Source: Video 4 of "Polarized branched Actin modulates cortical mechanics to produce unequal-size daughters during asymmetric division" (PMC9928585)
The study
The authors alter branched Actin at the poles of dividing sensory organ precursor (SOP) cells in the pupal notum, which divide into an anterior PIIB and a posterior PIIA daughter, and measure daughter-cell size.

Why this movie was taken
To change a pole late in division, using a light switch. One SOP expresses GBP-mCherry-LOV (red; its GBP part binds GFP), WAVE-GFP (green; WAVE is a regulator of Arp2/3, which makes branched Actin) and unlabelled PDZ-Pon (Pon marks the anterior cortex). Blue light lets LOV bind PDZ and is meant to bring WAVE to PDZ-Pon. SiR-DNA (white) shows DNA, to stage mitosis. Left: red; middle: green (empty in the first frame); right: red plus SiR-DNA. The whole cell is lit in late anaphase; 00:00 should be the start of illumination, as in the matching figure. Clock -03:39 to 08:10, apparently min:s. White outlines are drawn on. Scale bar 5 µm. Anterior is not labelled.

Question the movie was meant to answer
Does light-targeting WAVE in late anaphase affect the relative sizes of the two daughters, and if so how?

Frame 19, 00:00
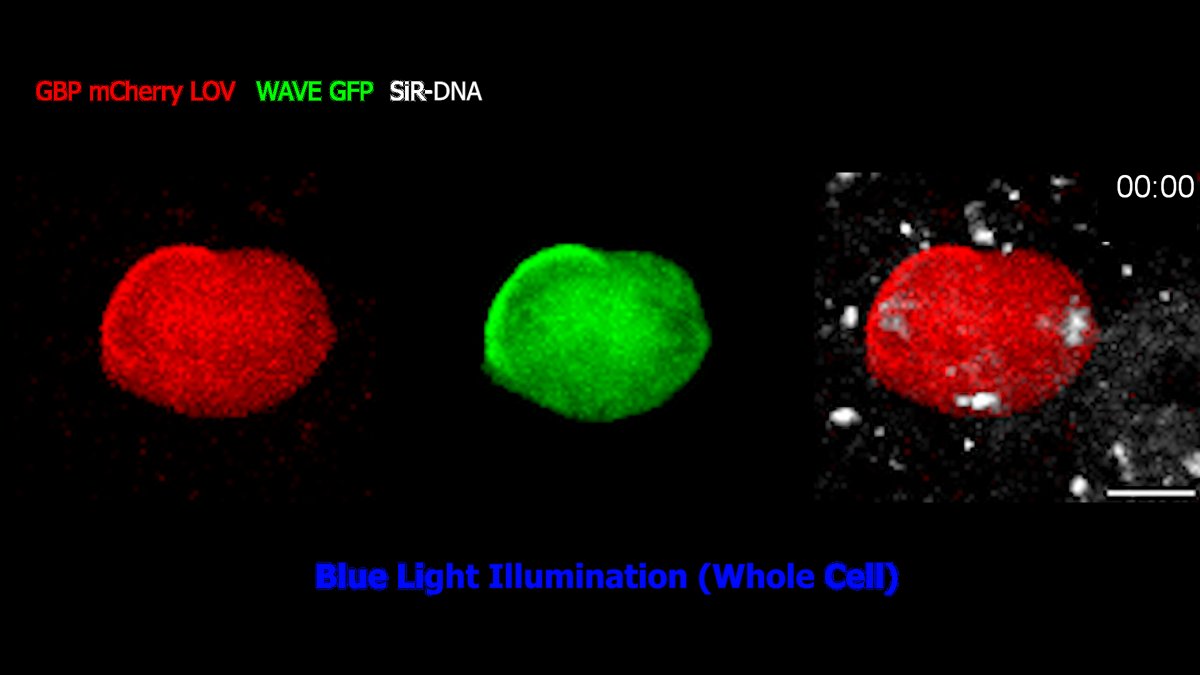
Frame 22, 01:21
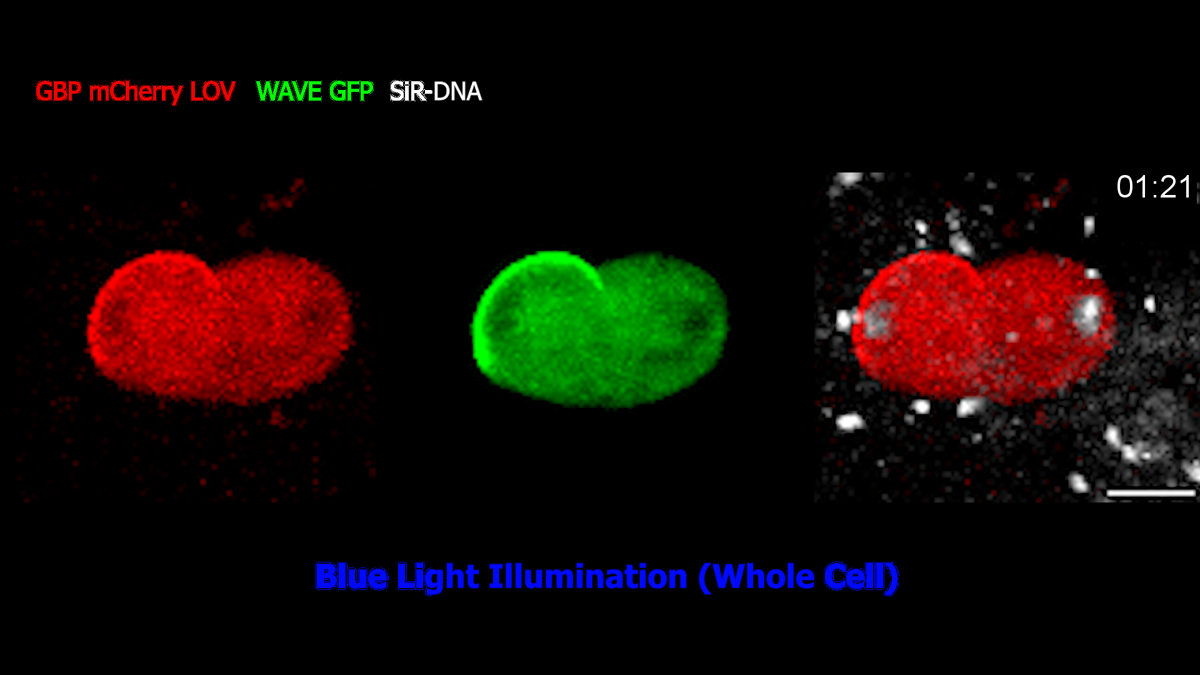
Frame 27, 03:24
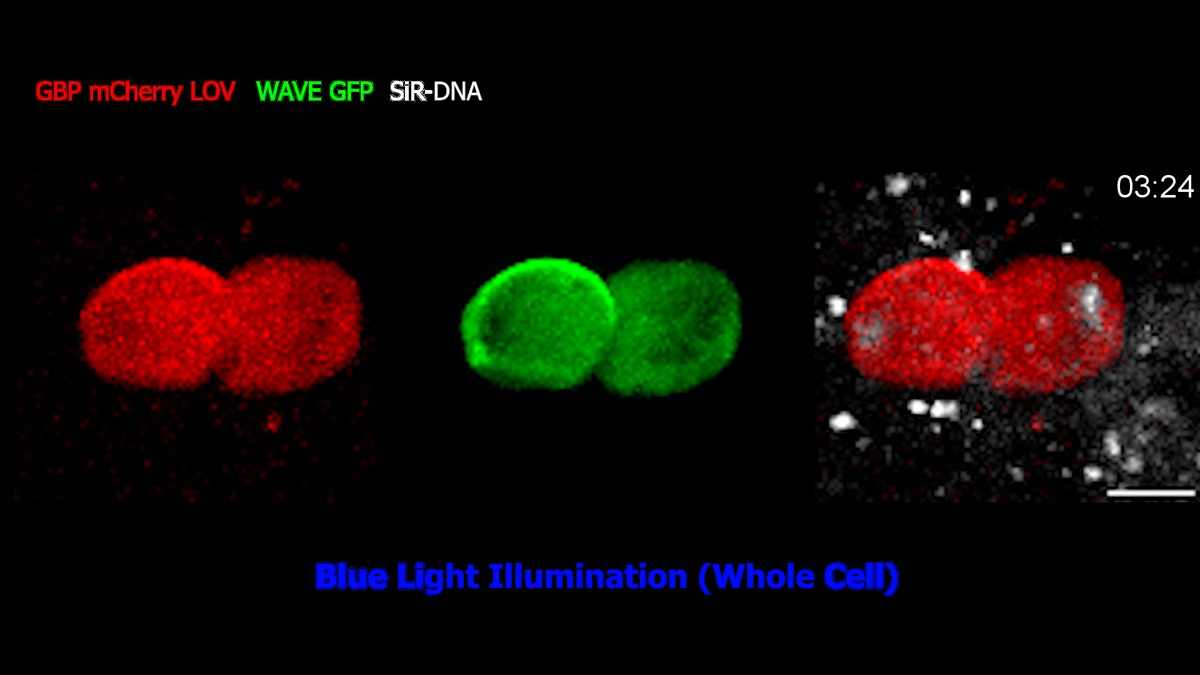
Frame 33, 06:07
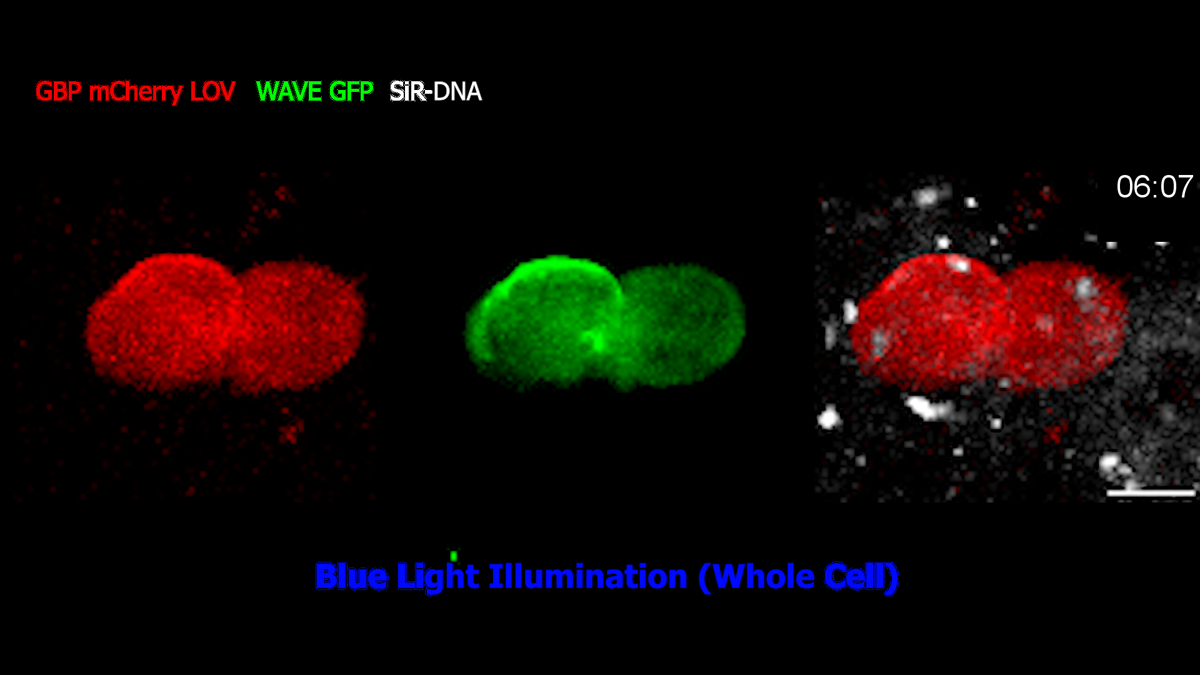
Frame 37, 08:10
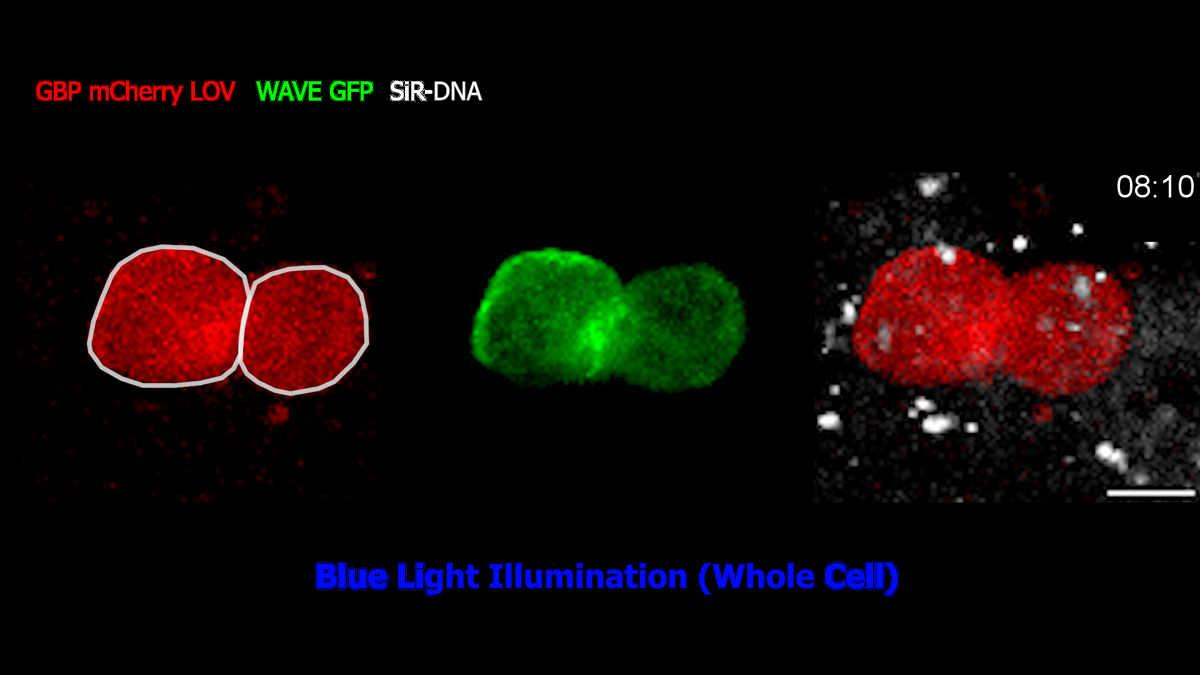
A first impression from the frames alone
The size reversal appears late, after the daughters look separate. Frames: the profiles are within about 10% at 03:24. The sister then shrinks slightly by 06:07, and the probable PIIB expands to about 1.25-1.4 times its sister's area by 08:10. Background knowledge: daughter size is usually set by furrow position and polar cortical mechanics during ingression. Inference: there may be two steps, with asymmetry lost during furrowing and then reversed by pressure-driven flow through an open bridge, by swelling, or by spreading. The shrinking and the growth are not simultaneous and total visible area rises, so tilt or flattening may explain part of it.

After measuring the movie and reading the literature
Reversed daughter sizes show only after neck narrows
In one fly sensory precursor cell whose WAVE was light-targeted in late anaphase, the two daughters look equal when the waist stops narrowing, and the WAVE-rich one comes to look about 30% larger over the next four minutes, although the flattened view cannot show whether real volume moved.

What cannot be settled comes first. The claim that daughters trade volume after separating needs z-stack volumes and a bridge tracer; neither is in the files. Tracing the curved boundary between the cells, the closest test I could run, gives a much weaker and noisy change, about 1.0 before and 1.04-1.20 after, with one failed frame.

What is seen is a late change of outline in one of one late-lit cell. From 01:21 to 04:05 the lobes are equal to slightly right-large (L/R 1.03 to 0.92-0.97) while the projected neck narrows from 7.8 to 5.6 um. Narrowing then stops and the ratio climbs: 1.03, 1.09, 1.18, 1.21, 1.36, 1.28 at 08:10. Ellipses fitted to the outer contours and several thresholds agree. Only seven distinct images cover 04:05-08:10.

The right lobe shrinks as the left grows, at constant cell length, with both notches moving about 1.1 um rightwards. That would suit transfer through an open neck, but total area dips 5% and the left cell appears to roll, so tilt, overlap or flattening may explain much of it. 'Separate' is not shown: the neck outline stays near 6 um.

Comparison movies give a mixed answer. Wild type is unequal from its first measurable furrow (0.53-0.54 at a 5.7-5.9 um neck), and tethered WAVE reads 1.20, 1.17, 1.26 at three time points; neither passes through equality after furrowing. Against uniqueness, wild type also drifts late, from 0.57-0.59 to 0.41-0.43, with blebbing, though the authors' mean 3D volumes are flat. No movie repeats late light targeting. By eye, two of two earlier-lit cells in Fig. 5b,c look near equal before inverting.

The delay is not surprising: after light, Actin rises and curvature falls gradually over about eight minutes in Fig. 6h,i. Actin was not labelled in this cell, so this link is inferred.

The source reports the endpoint and that sizes stay modifiable late, but Fig. 5d skips from 00:00 to 08:10. The nearest outside paper shows WAVE-dependent, progressive growth of asymmetry during worm Q.p cytokinesis and proposes flow through the furrow. What remains new is the delayed reversal of outline in one cell: a modest lead that the authors' own z-stacks could test.

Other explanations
1) Tilt, overlap and local flattening make an earlier asymmetry visible late (about 0.4 as main cause). For: convex left boundary over the right cell, edge dimming, area dip, weak change by curved-interface tracing; Actin-driven flattening without division is shown in Fig. 6g-i. Against: outer-contour ellipses also reverse, and the right lobe loses 14% by area and 22% by ellipse from 03:24 to 08:10. 2) Generic late drift seen in any SOP after the neck minimum, not a WAVE effect: wild type L/R falls about 25%, but it blebs, its direction favours its already larger cell, and the 3D mean in Fig. 1c is flat; about 0.15 as contributor, overlapping rival 1. 3) Swelling or spreading of the left cell alone (about 0.07): right cell shrinks and total returns to its 03:24 value. 4) Threshold or bleaching artefact (about 0.03): holds for thresholds 0.35-0.65 in red, and red cytoplasm L/R stays 1.10-1.21. 5) Passive furrow slip: not separable in one cell.

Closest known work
PMC9928585 (source, opened): same cell and same final inversion; the time course after neck narrowing is not plotted. PMC8885824 (opened), C. elegans Q.p neuroblast: nearest outside paper. Same: size ratio rises continuously during cytokinesis (1.2 to 2.7) with a WAVE-dependent polarised Arp2/3 cortex, and the authors propose that cytoplasm moves through the furrow. Differs: native asymmetry that grows, no reversal, no switch after furrow placement. Left as new: only the delayed timing of the outline reversal in one lit SOP. PMC5680339, PMC10238489 (search abstracts only, not opened): neuroblast myosin flows and furrow position.

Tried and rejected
Splits before a true neck (split falls at a cell end) and green at threshold 0.65 (drops the dim right cell) were discarded. Summed intensity as volume is invalid in a maximum projection. Video 2 in a check was clipped at the crop edge; redone uncropped in a check (last point 1.21 becomes 1.26). Video 3 splits with zero neck (drawn blue box) discarded. Curved-interface tracing is unstable but kept as evidence against. Rising green L/R cytoplasm ratio (1.06 to about 1.5) was not read as bridge closure, because cortical WAVE overlies the left cell in projection and red shows no such rise.

